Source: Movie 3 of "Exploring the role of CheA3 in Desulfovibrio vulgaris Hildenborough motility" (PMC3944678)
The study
The authors disrupt genes potentially related to motility in the anaerobic sulfate-reducing bacterium D. vulgaris Hildenborough, including three cheA genes that encode chemotaxis sensor kinases, and compare the strains in soft agar plates, capillary assays, electron microscopy and wet mounts.

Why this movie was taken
It is one of three recordings of live bacteria in liquid (wet mounts): wild type, the cheA3 insertion mutant, and the cheA3 mutant carrying a plasmid copy of cheA3 (pMO2027). The files share one caption that lists the strains in that order, so this third file is probably the plasmid-carrying (complemented) strain, but no label confirms it. There is a single panel, with no fluorescent marker. It was recorded with a camera phone held at the eyepiece of a Leica DM4000 microscope at 100x magnification, so the whole view may shift with the phone. Frame interval and scale are not given, and no clock is printed.

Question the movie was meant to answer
Do individual cells of this strain move by themselves in liquid, or not?

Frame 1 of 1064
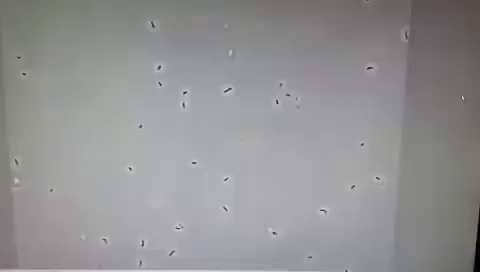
These are single cells of *Desulfovibrio vulgaris*, an anaerobic, curved rod that normally swims by rotating one polar flagellum, with a rotary motor powered by ion flow across the inner membrane. In the standard chemotaxis pathway, receptors control the kinase CheA, which passes phosphate to CheY, and CheY-P alters the motor's direction of rotation. In many bacteria, losing CheA leaves the flagellum turning but upsets reversals or turns, so swimming and steering are separable. If this is the complemented strain, as the file order suggests, the movie asks whether cells with plasmid-borne cheA3 propel themselves in liquid.

The population is sparse, with a few dozen mostly separate cells, so neighbours should rarely obstruct one another. Most are short, phase-dark rods, a few visibly bent; the longer or paired ones are possibly dividing. Their long axes point in many directions, with no sign of alignment by flow, and the few bright, blurred bodies are probably cells at other depths. Flagella are too thin to see here, and one frame cannot show motility. Swimming would appear as sustained, independent paths; Brownian motion would give only small jitter, and flow or phone movement would carry neighbours together. Air exposure in the mount could also affect swimming in this anaerobe.

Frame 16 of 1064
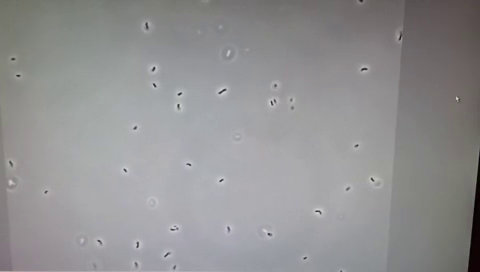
At least two cells are propelling themselves in liquid. A rod below the centre travels about three body lengths past stationary neighbours, after allowing for the small shift they all share. Its path is sustained, and it swings from an oblique to a steeper heading, staying roughly in line with its long axis. That fits thrust from a rotating polar flagellum, since Brownian jitter would not persist in one direction and flow would carry the neighbours too.

In the upper right cluster, a second cell swims most of a tight clockwise loop, only about two body lengths across. It leaves the space between its neighbours, rounds the far side and comes to lie nearly parallel beside one of them. Its long axis follows the curve all the way round, so steady thrust with steady turning explains the path better than diffusion or a chance contact. Circling close to the glass is a likely cause, and such a loop needs no CheA3 signal.

Most cells hold their relative positions, with only slight changes in angle. They are probably attached to the glass, or have idle or energy-starved motors. If this is the complemented strain, some cells can swim.

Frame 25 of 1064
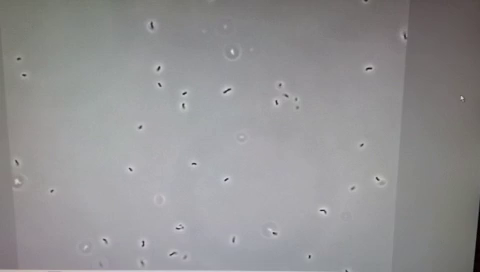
More cells are swimming under their own power, in different directions. After allowing for the shared shift, the rod below the centre advances about two more body lengths while its axis swings through vertical. Near the lower edge, a third rod makes a steady run in roughly the opposite direction. Bulk flow could not drive both, and steady displacement over successive frames is unlike Brownian jitter. This rod also fades as it goes, so it is probably leaving the focal plane.

In the upper right cluster, the looping cell passes its neighbour without sticking, swings over the top and heads back across the gap, so it closes its first clockwise loop and begins to repeat it. Repeating the same small circle points to continuous propulsion beside a surface, or to a loose tether, and argues against a single random turn or a reversal.

Most other cells stay put. Two pivot noticeably almost in place, as a loosely tethered cell would, whether driven by its motor or by thermal motion. Swimming is thus confirmed in a minority; it does not reveal whether CheA3 controls the turns.

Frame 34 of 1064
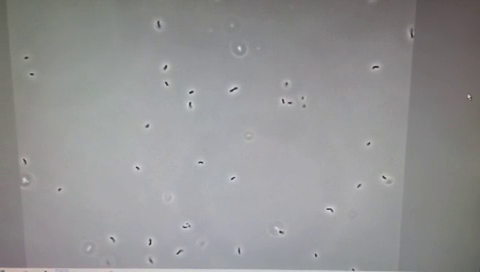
The same three cells keep swimming, so their motors sustain thrust rather than giving brief kicks. After allowing for the shared shift, the rod below the centre travels another one and a half to two body lengths along its nearly vertical axis, straighter than before, as expected when a polar flagellum pushes a cell lengthwise. The rod near the lower edge runs at least two body lengths in roughly the opposite direction and defocuses from a dark rod to a pale halo, supporting the earlier inference that it is leaving the focal plane.

In the upper right cluster, the third cell is half-way round a second clockwise loop that overlies the first, its axis turning with the path until it again lies crosswise near the neighbour it had passed. It has therefore travelled several body lengths while making almost no net progress. An even, one-sided circle fits a motor turning steadily in one sense near the glass better than reversals or a poorly coordinated motor; a loose tether is not yet excluded, and CheA3's role remains untested.

Most other cells hold position with only small changes in angle, so visible swimming is still confined to a minority.

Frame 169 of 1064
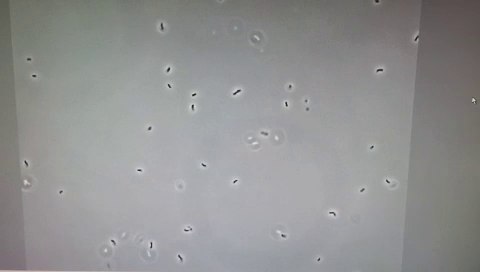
Swimmers redistribute in depth and gather for a time near the centre, while the stationary cells mark a layer they pass through. Three come from different directions. The rod from the lower edge swims about 20 body lengths upward as a pale body, darkens as it passes a fixed cell below the centre, so that it briefly looks like a sharp rod just above it, then blurs again. The looping cell of the upper right cluster breaks out of its circle, which rules out a permanent tether, runs toward the centre and goes pale there. A third enters from the upper right and covers roughly 30 body lengths, changing from pale to dark.

Two of these paths bend counterclockwise while pale and clockwise while dark, so curvature may depend on depth, perhaps on the nearer glass. The looping cell then hovers for several sampled moments, as if slowed or attached at another depth, but the others keep moving. No attractant is known, so this gathering is not evidence of chemotaxis.

Most dark cells keep their spacing, but one below the centre and one near the lower edge pivot through large angles in place, consistent with one-end tethering. Counting only sharp cells would underestimate the swimmers.

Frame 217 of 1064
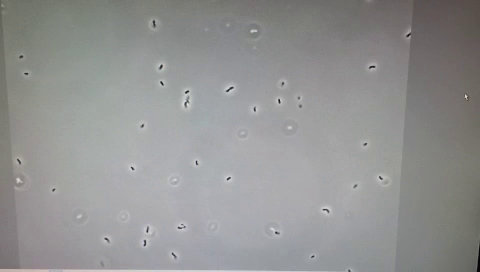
The central group of cells breaks up because most of its members swim apart, so the gathering was largely transient. The cell that had come in from the upper right, by now a dark rod, carries on toward the upper group for about a dozen body lengths, its long path bending clockwise as a whole, and comes to lie between two stationary cells. A second cell sharpens on its way toward the upper right cluster, another pale cell moves the opposite way and one barely moves. Such divergent paths rule out common drift and fit flagellar thrust.

At lower left, a pale cell sweeps round a smooth counterclockwise arc of about ten body lengths without coming into focus, the opposite bend to the dark rod's. A flagellate swimming along one glass surface should turn the opposite way from one on the facing glass, so this contrast hints at wall steering. Another swimmer enters from the lower edge on an almost straight run.

A dark rod appears beside a fixed cell at lower left and stays through the last two sampled moments, perhaps loitering near the glass. A stationary cell at left rocks without net rotation, probably thermal wobble on a tether. Steering by CheA3 remains untested.

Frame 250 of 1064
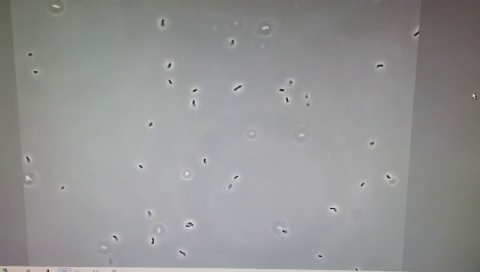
Several cells keep swimming on separate courses, through depth as well as sideways. The cell that had come to lie between two stationary cells in the upper group did not settle there, as the last note might suggest: it leaves, blurs, then sharpens again roughly nine body lengths away. Its companion reaches the upper right cluster and turns crosswise. A pale central cell climbs about five or six body lengths, darkening into a rod beside a fixed cell, while a pale cell at lower left travels the opposite way. Thrust from the polar flagellum explains such divergent paths; drift or Brownian jitter does not.

Another lower-left swimmer reverses its general direction after swinging crosswise, perhaps a motor reversal or a turn at a surface. Nearby, one rod crosses to a close pair, while another that had seemed settled above a fixed cell fades to a halo, so a stationary cell is not necessarily attached permanently. Most others stay put. Encounters with neighbours could be chance, and CheA3 signalling remains untested.

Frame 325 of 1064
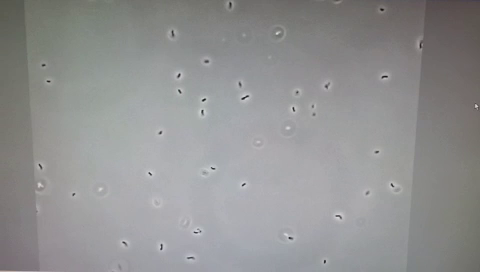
Swimmers keep sustained propulsion, and the sense in which they curve goes with their depth. After allowing for the shared shift, the dark upper-group swimmer follows a broad clockwise arc of roughly 15 to 20 body lengths to near the upper right cluster, and a dark rod leaving the lower pair also bends clockwise before passing out of view. Pale cells do the reverse: one at lower left turns counterclockwise over about 15 body lengths, and another right of centre curls counterclockwise through nearly half a turn. Steady curvature of opposite sense at two depths fits swimming along two facing glass surfaces; a consistently curved body alone would not predict it, and neither bend need be a chemotactic turn.

The rod beside the fixed cell below the centre travels nearly straight for a similar distance, fading, then sharpening just beyond a long stationary cell, so it crosses depth without visible obstruction. The crosswise cell leaves the upper right cluster for that long cell; probably the same one then veers away and resharpens in the upper group, though defocus leaves its identity uncertain.

Most others stay put, so these encounters remain transient, and CheA3 control is still untested.

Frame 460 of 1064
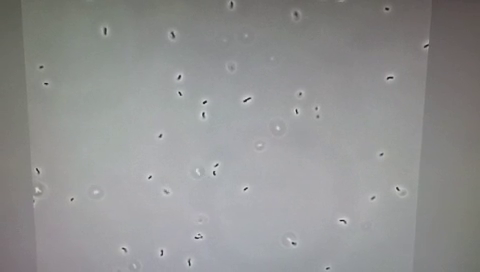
Two swimmers show hydrodynamic steering especially clearly. The pale cell at lower left seems hardly to have moved, but it has swum a nearly closed counterclockwise loop about eight body lengths across. It stays similarly defocused throughout, so it probably circles at a fixed depth, perhaps along the opposite glass. In other flagellated bacteria, rotation of body and flagellum near a wall bends the path into circles (PMC4438609), with no chemotactic signal needed.

The dark rod near the upper right cluster keeps sweeping clockwise, then blurs in the upper group and bends counterclockwise as a pale cell down to the central pair, about 30 body lengths in all. One cell thus changes its sense of turning as it changes depth, which fixed body curvature cannot explain; its neighbour near the long cell does much the same toward the upper edge.

A rod of the upper group runs about five body lengths, stops and comes back almost along the same line without a visible U-turn, its axis unchanged, so its motor probably reversed.

One rod enters at upper left; another sharpens near the upper edge and nearly stops. An otherwise stationary rod near the lower edge pivots about a quarter turn, consistent with tethering. CheA3's role remains untested.

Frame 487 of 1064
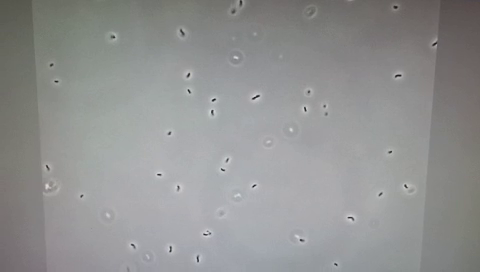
Swimmers near one depth keep curving the same way, which strengthens the wall-steering idea. The pale lower-left cell, probably the one that had looped, swims about four body lengths past a fixed cell on a steady arc, first toward it and then away, without changing focus. The pale cell beside the central pair travels five or six body lengths and also bends counterclockwise in this view. A shared handedness is what rotation of flagellum and body near the same surface would produce, whereas chance or chemotactic turns need not agree; two short arcs are only suggestive. A third pale cell, above the lower pair, covers under two body lengths, so propulsion varies between cells.

The upper-left rod swings through a wide range of angles with only about one body length of net travel, and the upper cell of the central pair pivots nearly in place, consistent with loose tethering, whether motor-driven or thermal. A rod comes beside the fixed cell at the upper edge, while another nearby defocuses. Most others stay put, and CheA3's role remains untested.

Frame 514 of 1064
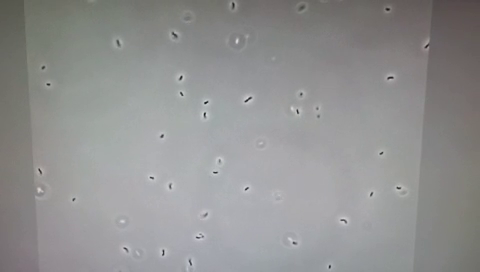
Swimmers at the pale, defocused depth keep bending the same way, adding support for wall steering. Allowing for the shared shift, the lower-left cell covers another three to four body lengths without changing focus, turning counterclockwise in this view. Another pale cell curves that way into the pair right of centre, and a third, fading, bends gently as it runs about seven body lengths past a fixed cell. A pale cell near the upper edge travels about three body lengths without a clear shared curve, so the handedness is not universal; it may be farther from the glass.

The rod that had joined the fixed cell at the upper edge swims about five body lengths away and blurs, so that contact was also transient. The upper-left rod, previously going nowhere, runs about two body lengths, swings steeply and seems to back up slightly, perhaps a motor reversal, so it was not firmly tethered. Most others stay put; CheA3's role remains untested.

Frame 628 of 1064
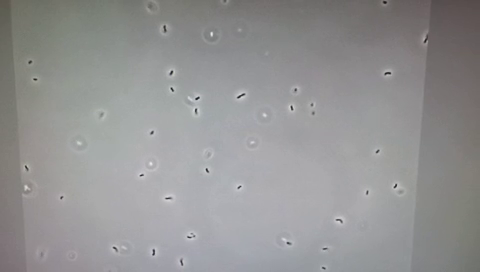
Swimmers at two depths curve in opposite senses, which is what wall steering predicts: a flagellate circling one way along one glass should circle the other way along the facing glass, seen from the same side. The pale lower-left cell, the earlier looper, stays defocused and makes another counterclockwise half-turn over more than 15 body lengths. The swimmer that had been fading right of centre darkens as it nears the layer of stationary cells and makes a wide clockwise sweep of about 30 body lengths into the lower right. Its even pace suggests continuous thrust.

One cell again shows both senses. It enters at the lower edge, bends clockwise as a dark rod, passes the central pair and then bends counterclockwise as a pale cell up to the upper group, some 25 to 30 body lengths. That is hard to explain by a fixed body curvature.

Another swimmer passes the fixed pair at far left, then runs over ten body lengths with only a slight bend, its focus changing, so it is probably away from either wall. A dark rod left of centre blurs and shifts two or three body lengths, slowing, as if loosely released from the layer. Most others stay put, and CheA3's role remains untested.

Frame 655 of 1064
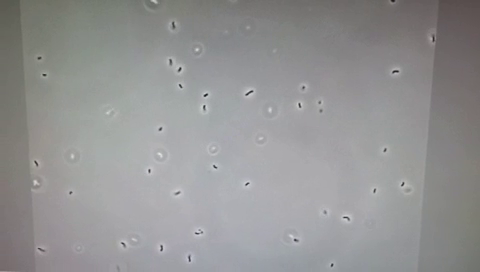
Swimmers at the two depths keep their opposite senses of curvature, strengthening the wall-steering explanation. After allowing for the shared shift, the lower-right rod, probably the earlier clockwise sweeper, travels about five more body lengths at an even pace, still bending clockwise, and fades beyond the bent fixed cell. At the pale depth, the left-hand swimmer bends counterclockwise over three to four body lengths. Another pale cell, right of centre, seems nearly still but traces a small counterclockwise loop about one and a half body lengths across, so it is swimming tightly or perhaps tethered.

Crossing between depths also continues: a pale cell leaves the upper group's pair, passes two fixed cells and darkens into a rod about six body lengths away. A pale cell near the upper edge barely moves at first, then runs steadily for about four, so thrust can resume.

A fixed rod left of centre pivots about a quarter turn in place, whether motor-driven or thermal. Most others stay put, and CheA3's role remains untested.

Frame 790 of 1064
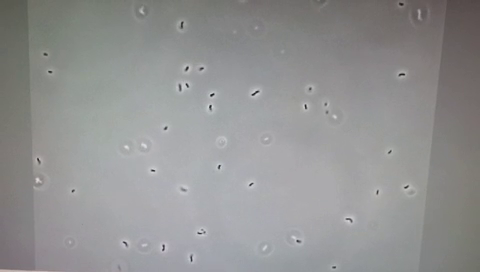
Swimmers again show the opposite curvature expected along two facing surfaces, and one probably changes its bend with depth. Allowing for identity gaps, the lower-right swimmer continues for more than 25 body lengths, up past the upper right cluster and then clockwise to the fixed bent cell beyond it. The pale left-hand cell instead passes below a small fixed rod and turns upward, about 15 body lengths counterclockwise. A rod leaving the upper group curves clockwise while dark, then fades and bends gently counterclockwise on its way to the upper edge. Wall drag on the counter-rotating body and flagellum explains this better than fixed body curvature, although a motor reversal could also contribute.

Other swimmers darken as they enter the layer of stationary cells, including one that pauses beside a fixed rod, then probably joins the upper group. The stationary rod at the right edge pivots, defocuses and moves away, so its attachment was reversible. Most others stay put, and CheA3's role remains untested.

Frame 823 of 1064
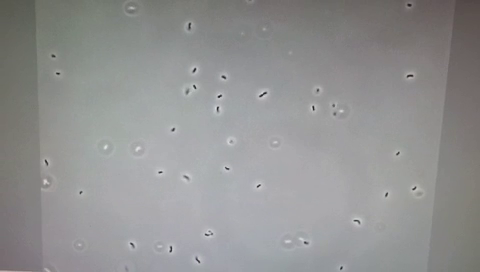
Another cell probably reverses its motor. In the upper group's close pair, the left-hand rod backs out obliquely by about two body lengths, then returns almost along the same line without a visible U-turn, ending slightly defocused. A single polar flagellum that switches rotation would push and then pull a cell this way; a stretchy tether or a brief hidden turn is possible, and the slow pace here makes a tether harder to dismiss. It does not show that CheA3 triggered the switch.

Wall steering gains more support. Two pale cells at left travel about four and two body lengths, both bending counterclockwise, and another by the upper right cluster makes a small counterclockwise loop. A dark rod leaving the upper group bends gently clockwise over about three body lengths, slowing late.

A pale cell near the lower edge approaches a fixed rod, while two fixed rods, one central and one at the lower edge, pivot in place, consistent with loose tethering. Most others stay put.

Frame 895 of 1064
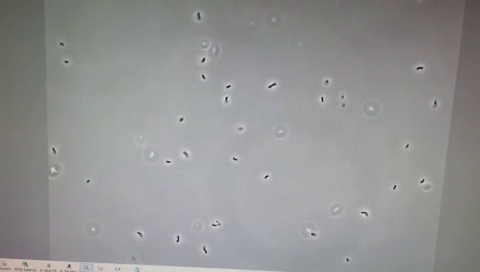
Swimmers at the two depths again circle in opposite senses, as wall steering predicts. After allowing for the shared shift, a pale cell at left swims an evenly paced counterclockwise U of about ten body lengths, while a dark rod enters at the right edge and arcs clockwise over seven or so.

One more cell probably reverses its motor, in one of the clearest cases. The dark rod that had slowed after leaving the upper group advances about two body lengths, nearly stops, then runs back almost along the same line and beyond, with no visible U-turn and its axis kept along the track. That fits a polar flagellum switching from push to pull, though a tight hidden turn is possible and nothing shows CheA3 triggered it.

The other pale left cell hardly moves sideways but becomes a dark spot, a rod, then a halo, so it probably swims steeply through the layer. The rod that had backed out of the close pair leaves upward and defocuses, which makes a permanent tether unlikely. Most others stay put.

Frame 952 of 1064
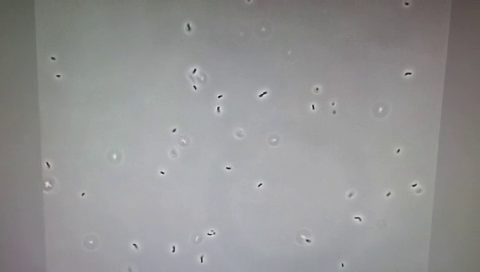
Swimmers at the pale depth again bend counterclockwise, reinforcing wall steering. At left, two pale cells meet, nearly overlap, then part. Assuming they did not swap identities, one makes an evenly paced counterclockwise arc of eight or nine body lengths, while the other doubles back in a tight counterclockwise turn, then runs about seven toward the fixed rods, nearly straight. The encounter leaves no lasting contact. By the upper right cluster, another pale cell completes a counterclockwise loop under two body lengths across and then moves off, so it is swimming tightly and not tethered.

One more cell possibly reverses its motor: a pale cell passes down through the upper group, sharpens briefly as it nears the pair below, stops, and retraces about two or three body lengths without a visible U-turn.

At lower right, a pale swimmer darkens into a rod and then blurs, so it crosses the layer of stationary cells. A rod left of centre slowly leaves that layer. Most others stay put, and CheA3's role remains untested.

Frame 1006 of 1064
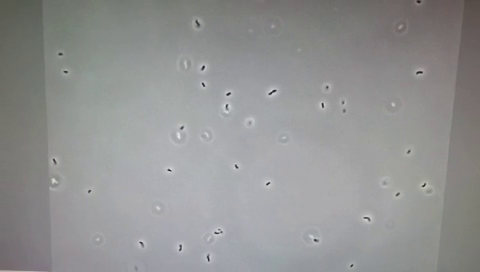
Another cell probably reverses its motor, and this is one of the clearer cases. In the upper group, a rod runs about four body lengths up toward the fixed rod near the upper edge, stops, then backs down almost the same line for a similar distance without a visible U-turn, fading into a halo. A push-to-pull switch fits best; a hidden tight turn is possible. A pale cell passes below the neighbouring pair and seems to return about two body lengths, but its identity is less certain.

Wall steering also continues: the pale left-hand cell makes a smooth counterclockwise arc of about ten body lengths without changing focus. The tight looper by the upper right cluster circles about twice more, counterclockwise, this time around nearly the same centre. A free cell near a wall can do this, and its circles had moved several body lengths before settling here, so a fixed tether is unlikely, although a temporary attachment is possible.

At lower right, a pale swimmer sharpens, crosses the layer and defocuses over about four body lengths. A central fixed rod pivots in place; most others stay put. CheA3's role remains untested.

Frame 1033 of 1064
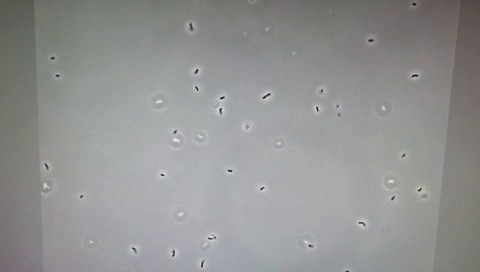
The cell that probably reversed in the upper group keeps running, and its path adds tentative support for a push-to-pull switch. Allowing for the shared shift, this pale rod goes down past the fixed pair, then bends clockwise away from it, about five body lengths in all, with its axis following the turn. Most pale swimmers bend counterclockwise. In other bacteria with one polar flagellum, reversing the motor also reverses the sense of circling near a wall, so a pulling cell could do this; swimming at another depth could too.

The other curves fit the earlier pattern. The lower-left pale cell bends gently counterclockwise over four to five body lengths, and the looper by the upper right cluster makes nearly another counterclockwise turn, tethered or not. Near the upper right edge, a pale cell darkens into a rod while running about four body lengths with a slight clockwise bend, entering the stationary layer.

The central fixed rod pivots again; most others stay put. CheA3's role remains untested.

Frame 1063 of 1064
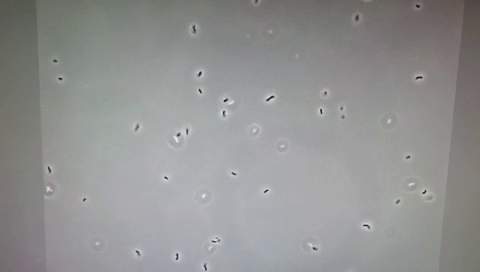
Swimmers keep propelling themselves to the end, and the two depths again curve in opposite senses, as wall steering predicts. After allowing for the shared shift, the dark rod near the upper right edge turns clockwise over about five body lengths. Four pale cells bend counterclockwise: one at lower left, one beside the lower right pair, one left of the upper group that darkens into a rod, and the looper by the upper right cluster. The looper makes about three-quarters of a turn, ending over one body length from where it began, so a fixed tether is less likely.

Another pale cell swims toward a fixed rod, sharpens and stalls beside it. Most others stay put.

The movie thus answers its question: some individual cells swim in liquid, several probably reverse, and many remain stationary. In the two companion recordings, wild type and cheA3 mutant if the caption order holds, cells also swim. Losing CheA3 then would not stop the flagellum, and swimming here is compatible with complementation but cannot show rescue. Any difference should lie in reversal or steering, and chemotactic steering remains untested.

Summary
*Desulfovibrio vulgaris* swims by rotating a polar flagellum, with a motor powered by ion flow across the inner membrane. Chemotaxis kinases such as CheA would act on steering, through CheY-P at the motor. No clock or frame interval is given, so times are frame numbers.

From frames 1 to 34, three cells moved independently while most neighbours held position; one swam a tight clockwise circle. By frames 169 to 325, swimmers were crossing the layer of stationary cells, changing from pale halos to dark rods and back, some travelling 20 to 30 body lengths. Contacts with fixed cells were mostly brief. Throughout, dark swimmers curved clockwise and pale ones mostly counterclockwise, as expected along two facing glass surfaces. One pale cell at lower left kept circling from about frame 271 to 823, over three turns. Several cells retraced their paths without a visible U-turn, first between frames 325 and 460, then between 790 and 1006, probably by motor reversal. Most stationary cells stayed put, though some pivoted and a few left. Swimming continued to frame 1063.

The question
Yes: some individual cells move by themselves in liquid. The movie answers this clearly for a minority. Frames 1 to 34 show cells running in different directions past stationary neighbours, which shared drift or phone movement cannot explain, and the runs are too persistent for Brownian motion. Long runs by frames 325, 628 and 790 confirm it, and swimming persists to frame 1063.

The movie answers only partly what this says about CheA3. The strain is probably the complemented mutant, but no label confirms it. Cells also swim in the two companion recordings, wild type and mutant if the caption order holds. The mutant then keeps a working flagellum, so swimming here cannot by itself show rescue; chemotaxis was not tested. Stationary cells may be attached, idle or affected by air, so they cannot simply be called non-motile.

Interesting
First, curvature follows depth: of 26 dark path segments long enough to measure, 21 bent clockwise and none counterclockwise, while pale ones bent counterclockwise 32 times and clockwise 11. Several cells switched sense as they changed focus (for example frames 325 to 460 and 514 to 628). The first companion file, probably wild type, shows the same pattern. This probably means wall steering along opposite glass surfaces, as in other bacteria (PMC4438609). I am fairly confident, though depth was not measured; three-dimensional tracking in chambers of known height would test it.

Second, several cells back along their paths (near frames 349, 853 and 977 most clearly), possibly as the flagellum switches between pushing and pulling. Reversal is likely, but hidden tight turns are possible. No clear retrace was found in the part of the second file examined, probably the mutant, which would fit a role for CheA3 in reversal, but too few tracks exist to conclude. High-speed imaging of labelled flagella, compared across the three strains, would test both.

Third, stationary and swimming cells coexist, and some cells exchange states: one rod at the right edge pivoted and left by frame 790. This could reflect reversible attachment or intermittent motor power. The exchange is fairly certain, its cause is not. Anaerobic chambers with non-stick glass, varied oxygen and a membrane-potential dye could separate these explanations.

